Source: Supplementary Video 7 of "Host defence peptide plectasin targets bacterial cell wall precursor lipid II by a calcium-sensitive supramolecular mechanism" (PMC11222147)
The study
Plectasin is a host defence peptide that binds lipid II, a precursor of the bacterial cell wall. The authors use solid-state NMR, high-speed atomic force microscopy (HS-AFM) and activity assays to study how it acts on membranes, and whether calcium ions and the membrane lipids matter.

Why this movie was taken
It compares two calcium conditions after plectasin has covered the membrane. There are no cells and no fluorescent markers: the samples are synthetic bilayers of DOPC/DOPG with 1% lipid II, supported on mica and imaged in buffer. Each panel is a tilted 3D view of surface topography, so relief shows height; no height scale is printed. Left: with Ca2+ (1 mM in these experiments). Right: without Ca2+. The sides are given by the caption, not labelled in the frames. Imaging rate 0.5 frames per second; printed clock 0 to 38 s. The clock's zero does not appear to be the moment of plectasin addition. Scale bar 100 nm.

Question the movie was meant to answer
What are the topography and the movement over time of a plectasin-covered membrane surface, and do they differ with and without calcium?

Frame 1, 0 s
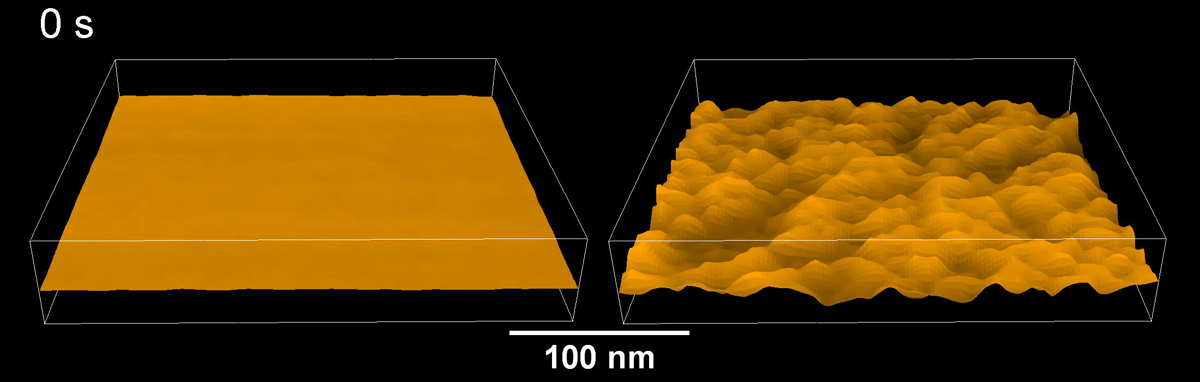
Plectasin, a small fungal defensin of about 40 residues, kills Gram-positive bacteria by capturing lipid II, the membrane-anchored carrier that delivers cell-wall building blocks. Other work shows that it grips lipid II's pyrophosphate and nearby sugar-peptide headgroup, so the precursor can no longer feed wall synthesis, and that the bound complexes gather into larger assemblies. Here the system is reduced to plectasin, a DOPC bilayer carrying 1% lipid II, and anionic DOPG, which should attract the cationic peptide. The experiment asks whether Ca2+ changes how the peptide layer is organised and how it moves.

Plectasin already covers both membranes, so binding itself is not being filmed. With Ca2+, the covered surface is almost featureless, which fits a dense, evenly packed peptide layer, although topography alone cannot identify the molecules or exclude motion too fast for the scan. Without Ca2+, the surface is crowded with irregular mounds and hollows, many of them tens of nanometres across. A single plectasin is only a few nanometres wide, so, even allowing for tip broadening, the mounds are probably clusters of peptide, perhaps with deformed membrane beneath. The relief comparison assumes both panels share a height scale. Whether these mounds are fixed or mobile needs later frames.

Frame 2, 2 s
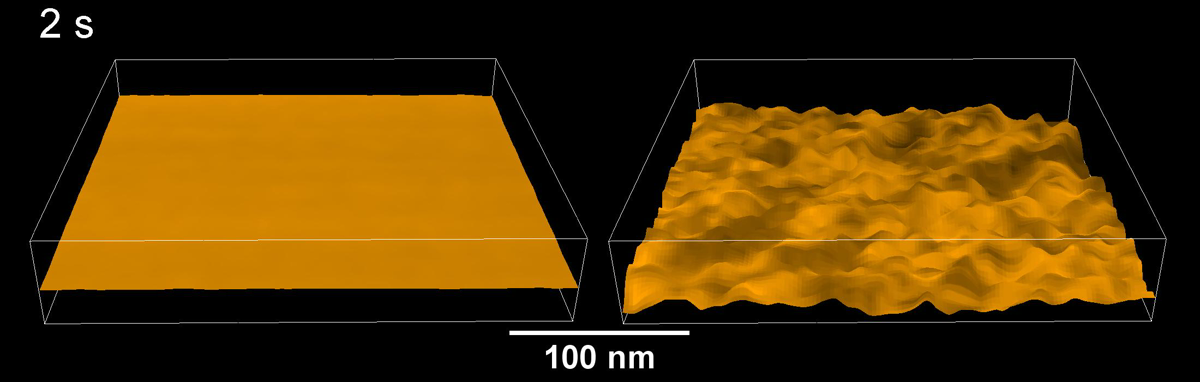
Without Ca2+, the plectasin-covered membrane reorganises within a single 2 s interval: along its near and far edges, where the outline shows height directly, the mounds and dips of 0 s have been replaced. Light and dark patches across the interior still resemble those of 0 s, but they do not fit the new outline, so they look like shading carried over from the earlier scan and are not evidence of lasting hollows. The peptide–lipid II groupings are therefore probably not a fixed lattice, but parts of a loosely held layer that shift, split or merge, perhaps with the bilayer undulating beneath. Individual lipids in fluid bilayers can cross a field this size well within 2 s, so such speed is plausible. Because the pattern is not sampled between frames, drifting groups cannot be told from ones that dissolve and reform, and unstable tip tracking over soft material could contribute.

With Ca2+, the layer stays flat, with no resolvable rearrangement. Other work places the divalent-cation site of plectasin in its short acidic stretch, Asp-Glu-Asp-Asp, and links cation binding there to contacts with neighbouring peptides in the assembly (PMC13139365). Ca2+ might hold the layer together that way, though this movie cannot show it.

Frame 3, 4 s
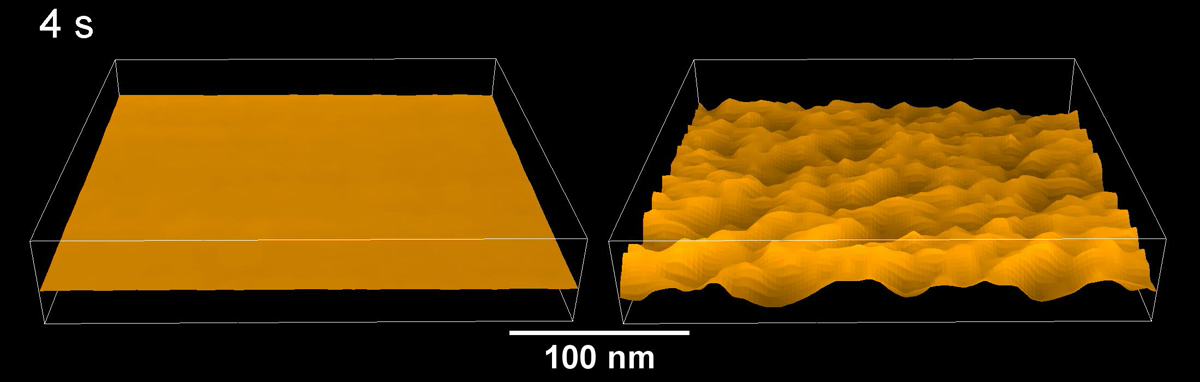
Without Ca2+, the plectasin-covered membrane has rearranged again: the outline of 2 s has no counterpart, and broad swells with deep troughs now shape the near edge, where the relief is about half again as deep as before. The far edge is not deeper, so this looks like a local, passing fluctuation and not a swelling of the whole layer. Repeated turnover without smoothing suggests that peptide–lipid II groupings keep forming and loosening, as weak, reversible contacts would allow, or that the bilayer beneath keeps undulating.

Many mounds now merge into ridges running the same way across the membrane. A real alignment of clusters is possible, but if the ridges follow the scan lines, material moving or being nudged by the tip between successive lines would draw the same pattern, so they are weak evidence for fibrils.

With Ca2+, the layer remains flat and unchanged, consistent with peptides held in a cohesive sheet at this resolution.

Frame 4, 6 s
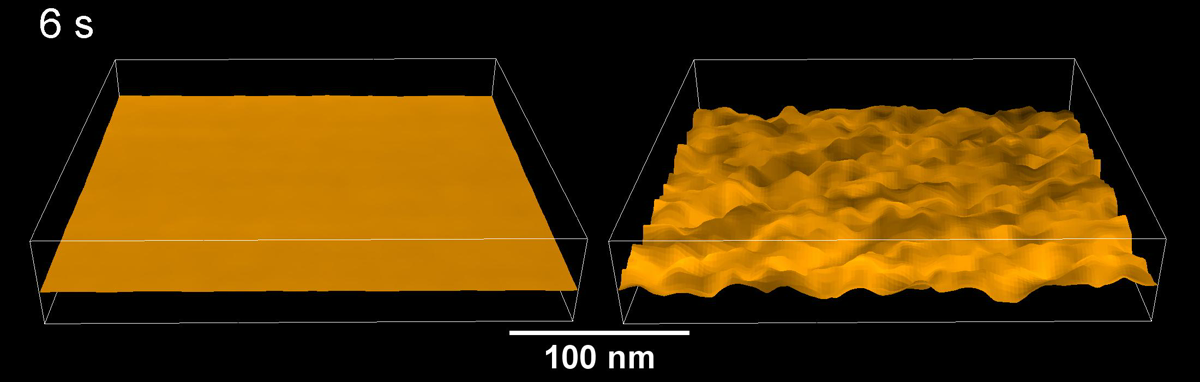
Without Ca2+, the plectasin-covered membrane replaces its relief for a third interval in a row. Along the near edge, the rounded swells and deep trough of 4 s give way to narrower, closer-spaced crests, with about twice as many dips and relief about a third shallower. Interior patches that resemble 4 s follow that earlier outline and not the new one, so they do not show lasting hollows. The layer seems to keep exchanging its relief, with no sign yet of maturing into stable assemblies. That argues against long-lived fibrils but not short-lived ones: a faster companion movie of the same membrane without Ca2+ shows fibril-like strands that change continually.

With Ca2+, the surface stays flat. Plectasin–plectasin cohesion is one explanation, but the support offers another: Ca2+ might bridge anionic DOPG to negatively charged mica, while without it the bilayer could sit more loosely and move with its peptide coat. In the companion movie without Ca2+, however, bare bilayer beside the peptide layer is clearly smoother than the layer itself, so a loose bilayer alone is an unlikely source of the relief. Peptide-driven deformation of the bilayer remains possible.

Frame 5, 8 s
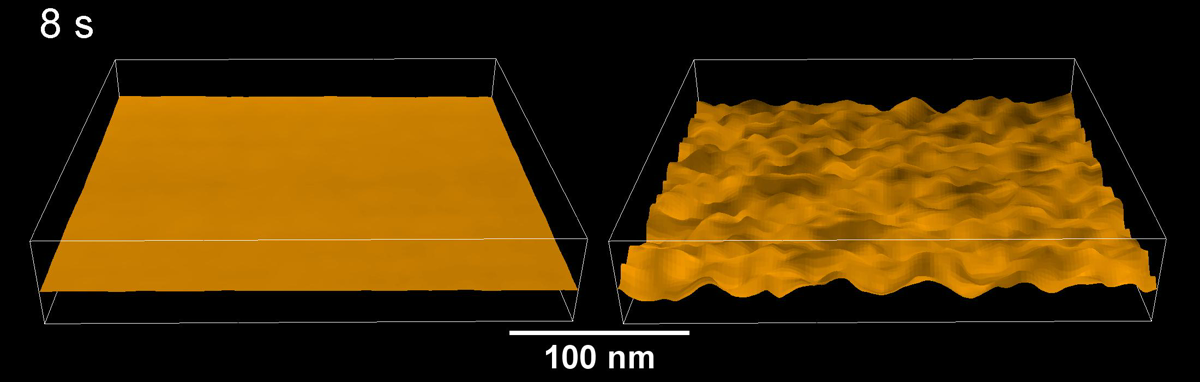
Without Ca2+, the plectasin-covered membrane is still turning over: along its edges, none of the crests or hollows of 6 s can be matched confidently at 8 s, yet their height and spacing stay broadly similar. A changing pattern with steady overall roughness fits a layer that keeps fluctuating without visibly growing larger assemblies or settling.

Losing a crest between frames does not mean that plectasin has let go of lipid II, because an intact group could simply have moved or changed shape. Weak lateral contacts between bound complexes are therefore enough to explain the turnover. Other work fits this: without Ca2+, plectasin still forms a large carpet on lipid II membranes, but a disordered one (PMC13139365).

With Ca2+, the layer remains flat, with no visible rearrangement.

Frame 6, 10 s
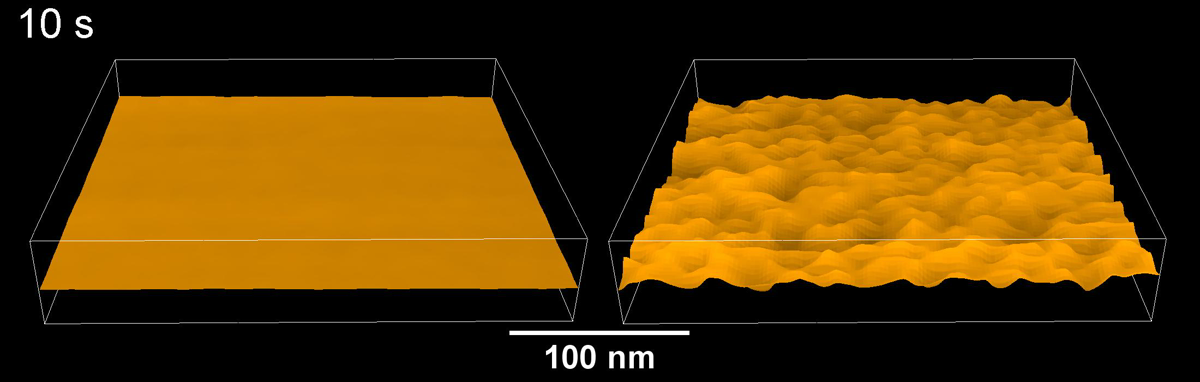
Without Ca2+, the plectasin-covered membrane has again exchanged its relief, and the new relief is gentler: rounded mounds, about 45 nm apart along the near edge, with the outline roughly a quarter shallower than at 8 s along the near edge and a fifth along the far edge. The near edge is the smoothest seen so far. Peptides may be packing a little more evenly, but the surface also rises as it smooths, so a change in tip tracking could do the same, and one frame cannot show settling.

The true pace of rearrangement is probably faster than 2 s. In the faster companion movie without Ca2+, the fine pattern inside the peptide layer keeps only a weak resemblance after 0.2 s, while the layer's outer boundary changes more slowly. Bound complexes may therefore jostle within a carpet that holds together as a whole, although scan noise also adds to the apparent speed.

With Ca2+, the layer stays flat, with no visible rearrangement.

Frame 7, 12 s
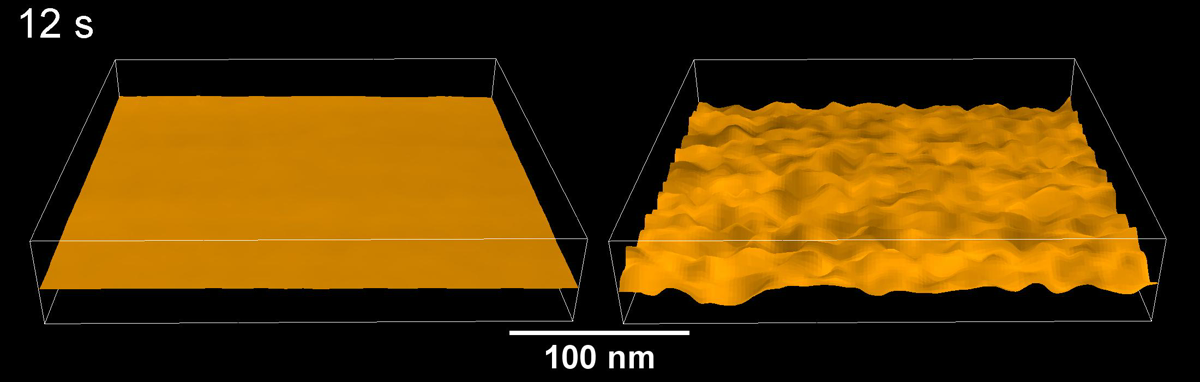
Without Ca2+, the plectasin-covered membrane keeps fluctuating: the row of bumps along the near edge at 10 s is partly replaced by one broad dip, roughly 50 nm across, beside a flatter stretch, and the outline there deepens again. Peptide clusters may have drifted apart and left a thinly covered patch, or the bilayer may have sagged locally. Without a height scale, the dip cannot be called a hole, and other work attributes plectasin's action to sequestering lipid II and blocking wall synthesis (PMC13139365).

Across the interior the light and dark patches still follow the 10 s relief and not the present outline, so they cannot tell whether the rounded mounds have become finer crests or have persisted.

With Ca2+, the layer stays flat, so nothing resolvable here forms, opens or moves in it.

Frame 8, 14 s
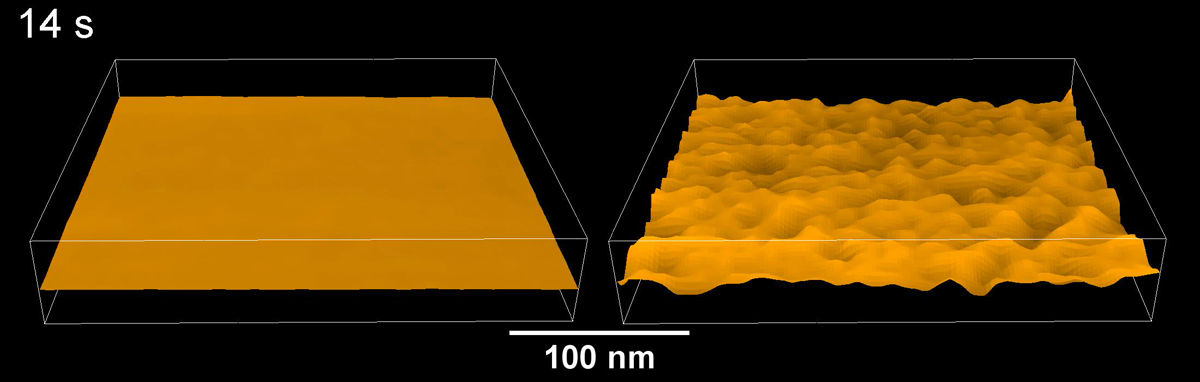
Without Ca2+, the plectasin-covered membrane has partly filled in the broad dip seen at 12 s. A shallower, narrower hollow, roughly 40 nm across, now lies closer to the corner, and a separate deep notch has opened farther along the near edge. One depression may have shifted and shrunk, or one closed as others formed; a 2 s gap cannot distinguish these. Either way, the dip was probably not a lasting defect or a stable bare patch. Peptide–lipid II complexes flowing back into a thinned area could fill it, as could the bilayer rebounding from a local sag.

Farther in, the surface carries rounded mounds and pits, and no ridge can be followed from 12 s. A long raised band behind the near edge runs along the same direction as the earlier ridges, so a height jump between scan lines could explain it as well as aligned clusters.

With Ca2+, the layer stays flat, with no comparable dips opening or refilling.

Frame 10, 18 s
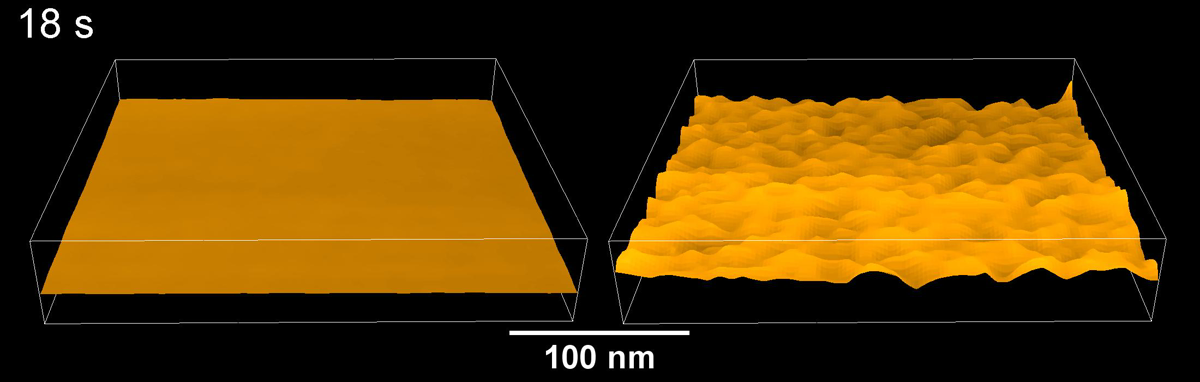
Without Ca2+, the plectasin-covered membrane keeps replacing its relief from 14 to 18 s. The hollow near the corner at 14 s has a possible counterpart in the near-edge outline at 16 s and has levelled by 18 s, and a deep notch farther along has a candidate within about 10 nm in each frame. Such matches are no more common between neighbouring frames than chance predicts, however: about two dips in five find a partner this close even in frames many seconds apart. The interior at 16 s does look much like 14 s, but its shading follows the 14 s outline and not its own, so it does not show hollows persisting. Nothing here therefore requires peptide–lipid II groupings, or sags between them, to last 2 s or more.

The near half also stands higher at 18 s. A shift in the scan's height baseline could cause this, so it need not mean more bound peptide.

With Ca2+, the layer stays flat, with no resolvable rearrangement.

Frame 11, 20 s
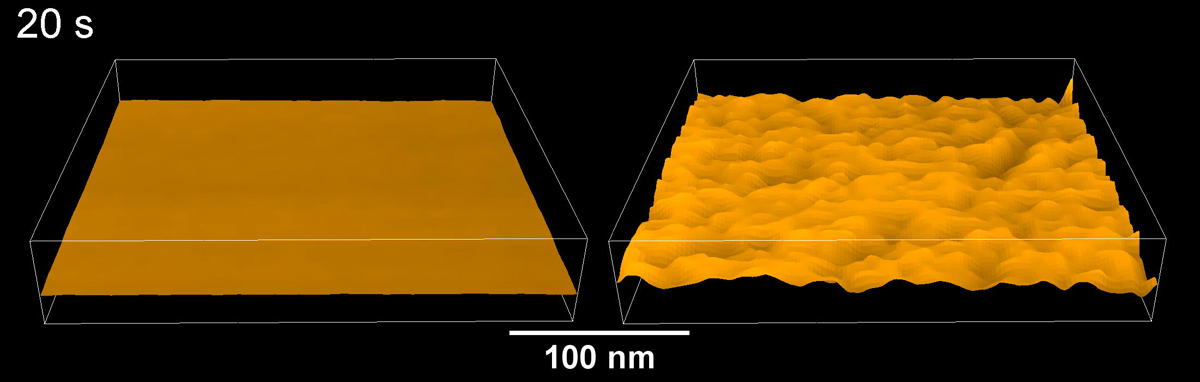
Without Ca2+, the plectasin-covered membrane keeps reshuffling, and a new steep-sided hollow, roughly 30 nm across, has opened in its far half, where 18 s showed only gentler mounds and dips. Shading agrees with the outline in both frames, so this is a real change in relief within 2 s. Peptide–lipid II groups moving apart, or the bilayer sagging between them, could make such a hollow; its depth is unknown, so it need not be a pore. Along the near edge the dips of 18 s are again exchanged, with no more close matches than chance would give.

The far half now stands about as high as the near half, so the 18 s difference was not a lasting regional build-up of peptide. A height-baseline shift partway through that scan remains the simplest explanation.

With Ca2+, the layer stays flat, with no comparable hollow.

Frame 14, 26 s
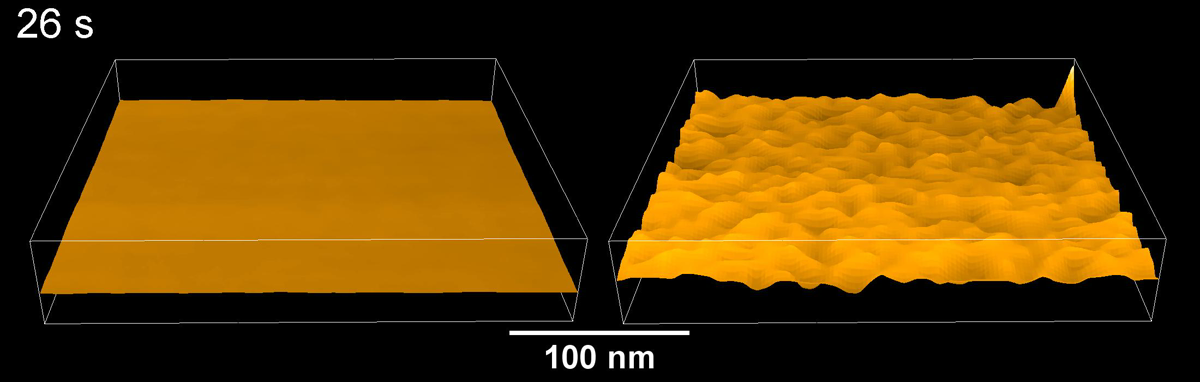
Without Ca2+, the plectasin-covered membrane keeps opening and refilling hollows without building larger assemblies. The steep hollow in the far half at 20 s has no counterpart by 24 s; its dark trace at 22 s is probably shading carried over, so it may have closed within 2 s. Steep peaks near the close corner at 24 s are gone at 26 s. Mound spacing remains a few tens of nanometres, so the groupings show no visible coarsening.

The relief need not mean separate clusters. In companion movies without Ca2+, plectasin spreads across the same kind of membrane as a continuous layer with distinct edges, so bound complexes already hold together over hundreds of nanometres. The mounds and hollows here are then probably disorder and local motion within a carpet, perhaps with some deformation of the membrane beneath. The near half again stands higher, as at 18 s, which favours a recurring baseline shift over peptide accumulation; the tall far-corner spike is probably also a scan-edge effect.

With Ca2+, the layer stays flat, with no resolvable hollows.

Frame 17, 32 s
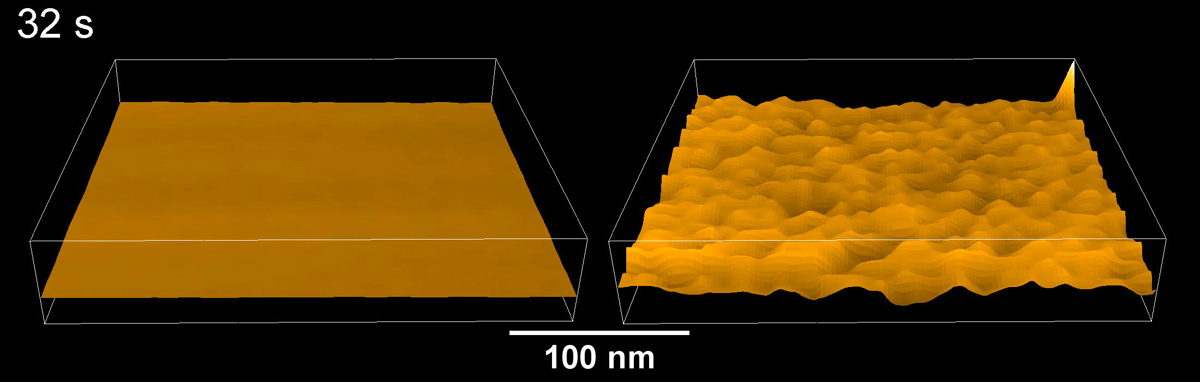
Without Ca2+, the plectasin-covered membrane still fluctuates. At 30 s its near edge is mostly level but broken by two deep, narrow dips; by 32 s these have given way to a more evenly spread series of mounds and hollows. Local gaps in the peptide layer may have closed, or the bilayer may have rebounded, within 2 s. Two far-half hollows appear to last from 28 to 30 s, but the shading at 30 s still follows the 28 s relief, so neither their survival nor a change from a pitted sheet to separate mounds is shown. Both 28 and 32 s, where shading and outline agree, show mounds and dips of the familiar kind.

The raised near-edge strip ends in a long step, favouring a baseline jump over a band of extra peptide, and the corner spike stays fixed while everything around it changes, as a scan-edge effect would.

With Ca2+, the layer stays flat, with no resolvable mounds or pits.

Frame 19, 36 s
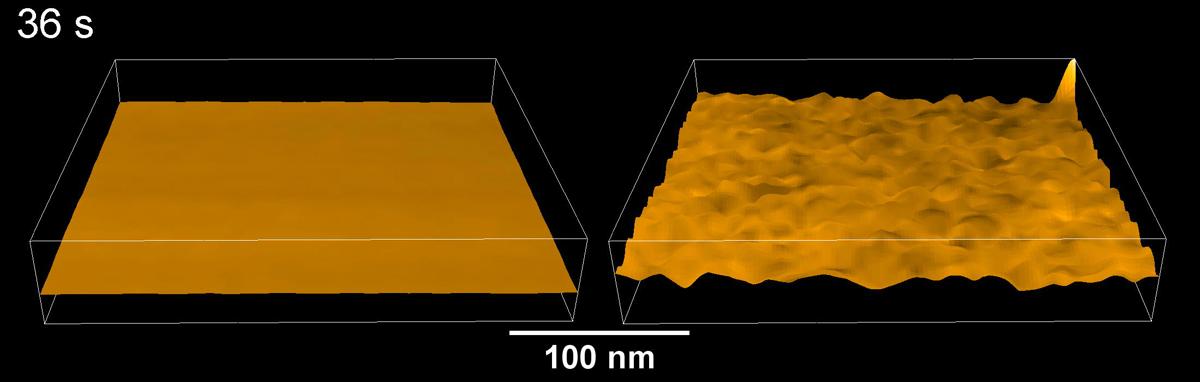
Without Ca2+, the plectasin-covered membrane replaces its edge outline at both 34 and 36 s, with no crest or hollow that can be followed beyond chance. The interior looks more continuous and pitted than at 32 s, but at 34 s the shading still follows the 32 s relief, and at 36 s it does not fit the outline either. The outline itself stays mounded: the near edge is shallower at 34 s and recovers by 36 s, while the far edge keeps about the same relief in both frames. The frames therefore do not show a switch from separate peptide mounds to a sheet, and the apparent small pits cannot be read as gaps in the coat.

What is supported is continued local exchange, as expected if peptide–lipid II complexes jostle in a disordered layer or drag the bilayer with them. The raised near-edge strip is also gone, as expected of a baseline jump.

With Ca2+, the layer stays flat, with no resolvable pits.

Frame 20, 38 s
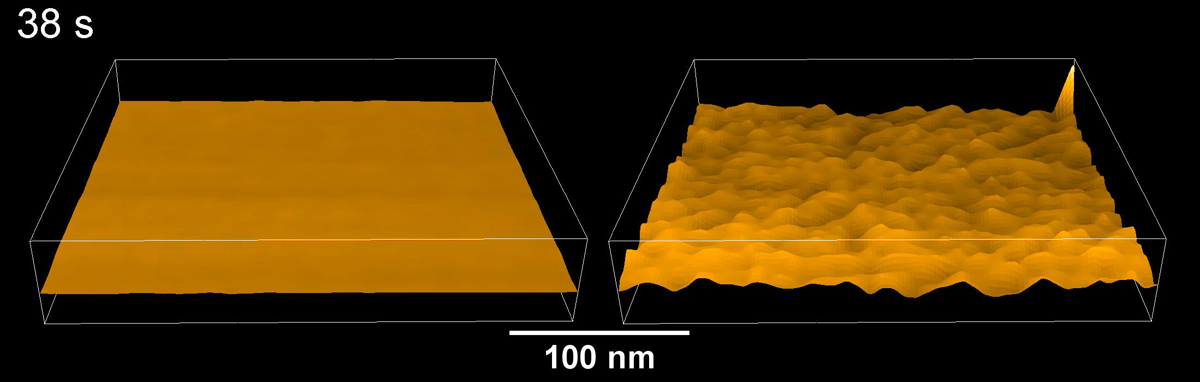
Without Ca²⁺, the plectasin-covered membrane again exchanges its outline within 2 s and ends as a field of mounds and short crests, roughly 15–40 nm across. Shading and outline agree at 38 s, so these mounds are real relief; the smoother, pitted look of 36 s does not fit that frame's own outline, so no switch from a sheet back to mounds is shown. The near half again stands higher, as the near-edge strip did at 32 s, which still favours a baseline jump.

With Ca²⁺, the layer ends as flat as it began, its outline varying by only about a tenth as much as the other membrane's. Across 38 s, the movie thus shows a smooth, apparently static surface with Ca²⁺ and a rough, fluctuating one without it. The rough layer became about a quarter shallower after the first 8 s and then held steady, without visibly coarsening. The simplest reading is that Ca²⁺ helps bound plectasin pack into a more ordered sheet: other work finds a large but disordered carpet at low Ca²⁺ and a highly ordered one at high Ca²⁺ (PMC13139365). Ca²⁺ steadying the DOPG bilayer on mica could still contribute.

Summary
Plectasin captures lipid II, the carrier of bacterial cell-wall building blocks. Other work shows that the bound complexes gather into large carpets, disordered at low Ca²⁺ and highly ordered at high Ca²⁺ (PMC13139365). Here plectasin already covers both DOPC/DOPG membranes at 0 s, so binding is not filmed. With Ca²⁺, the covered membrane stays almost featureless from 0 to 38 s, its outline varying by only about a tenth as much as the other's. Without Ca²⁺, it carries mounds and hollows, with dips along the near edge mostly 25–75 nm apart. Their outline is replaced every 2 s, with no more matches than between frames many seconds apart. Interior hollows that seem to last (14–16 s, 28–30 s), and a seeming switch to a pitted sheet (34–36 s), come from shading carried over from an earlier scan or at odds with the outline. Relief falls by about a quarter after the first 8 s, then holds; nothing visibly coarsens. My reading is that Ca²⁺ helps plectasin–lipid II complexes pack into an ordered sheet, while without it complexes jostle within a disordered carpet.

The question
The two conditions differ throughout. The plectasin-covered membrane is smooth and apparently static with Ca²⁺, but rough and fluctuating without it; 0, 4, 14, 26 and 38 s all show this contrast, and the edge outlines of successive frames show the turnover. The movie answers the descriptive question clearly at this resolution, if both panels share a height scale. It answers only partly what moves: surface height cannot separate peptide groups from bilayer deformation or tip effects, 2 s sampling misses faster motion, and about half of the frames without Ca²⁺ have shading that does not match their outline. It does not show why Ca²⁺ matters, and flatness does not prove that molecules are immobile. No replicates are shown.

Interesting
1. Without Ca²⁺, the relief loses its identity within 2 s (every interval, 0–38 s). A faster companion movie keeps only a weak resemblance after 0.2 s, yet its peptide layer holds together at a visible boundary. The carpet may be cohesive as a whole but mobile inside; scan noise and tip force could exaggerate this. Confidence is moderate. Faster line scans, varied tip force and single-molecule tracking of labelled lipid II would test it.

2. Without Ca²⁺, both edges are about a quarter shallower from 10 to 38 s than from 0 to 8 s. The carpet may pack slightly tighter, or tip tracking may change, since the surface also rises near 10 s. Confidence in packing is low. Longer recordings at constant force, with a printed height scale, would separate these.

3. With Ca²⁺, no gaps, edges or domains appear, so any packed layer must be very even. Other work places divalent cations at plectasin's acidic stretch and links binding there to contacts between neighbouring peptides (PMC13139365). Ca²⁺ bridging DOPG to mica is an alternative, but in a companion movie without Ca²⁺ bare bilayer is smoother than the peptide layer beside it, so a loose bilayer alone is an unlikely cause of the roughness. Confidence is moderate that the peptide layer matters most. Acidic-stretch mutants, DOPC-only membranes and Ca²⁺ chelation during imaging would test it.

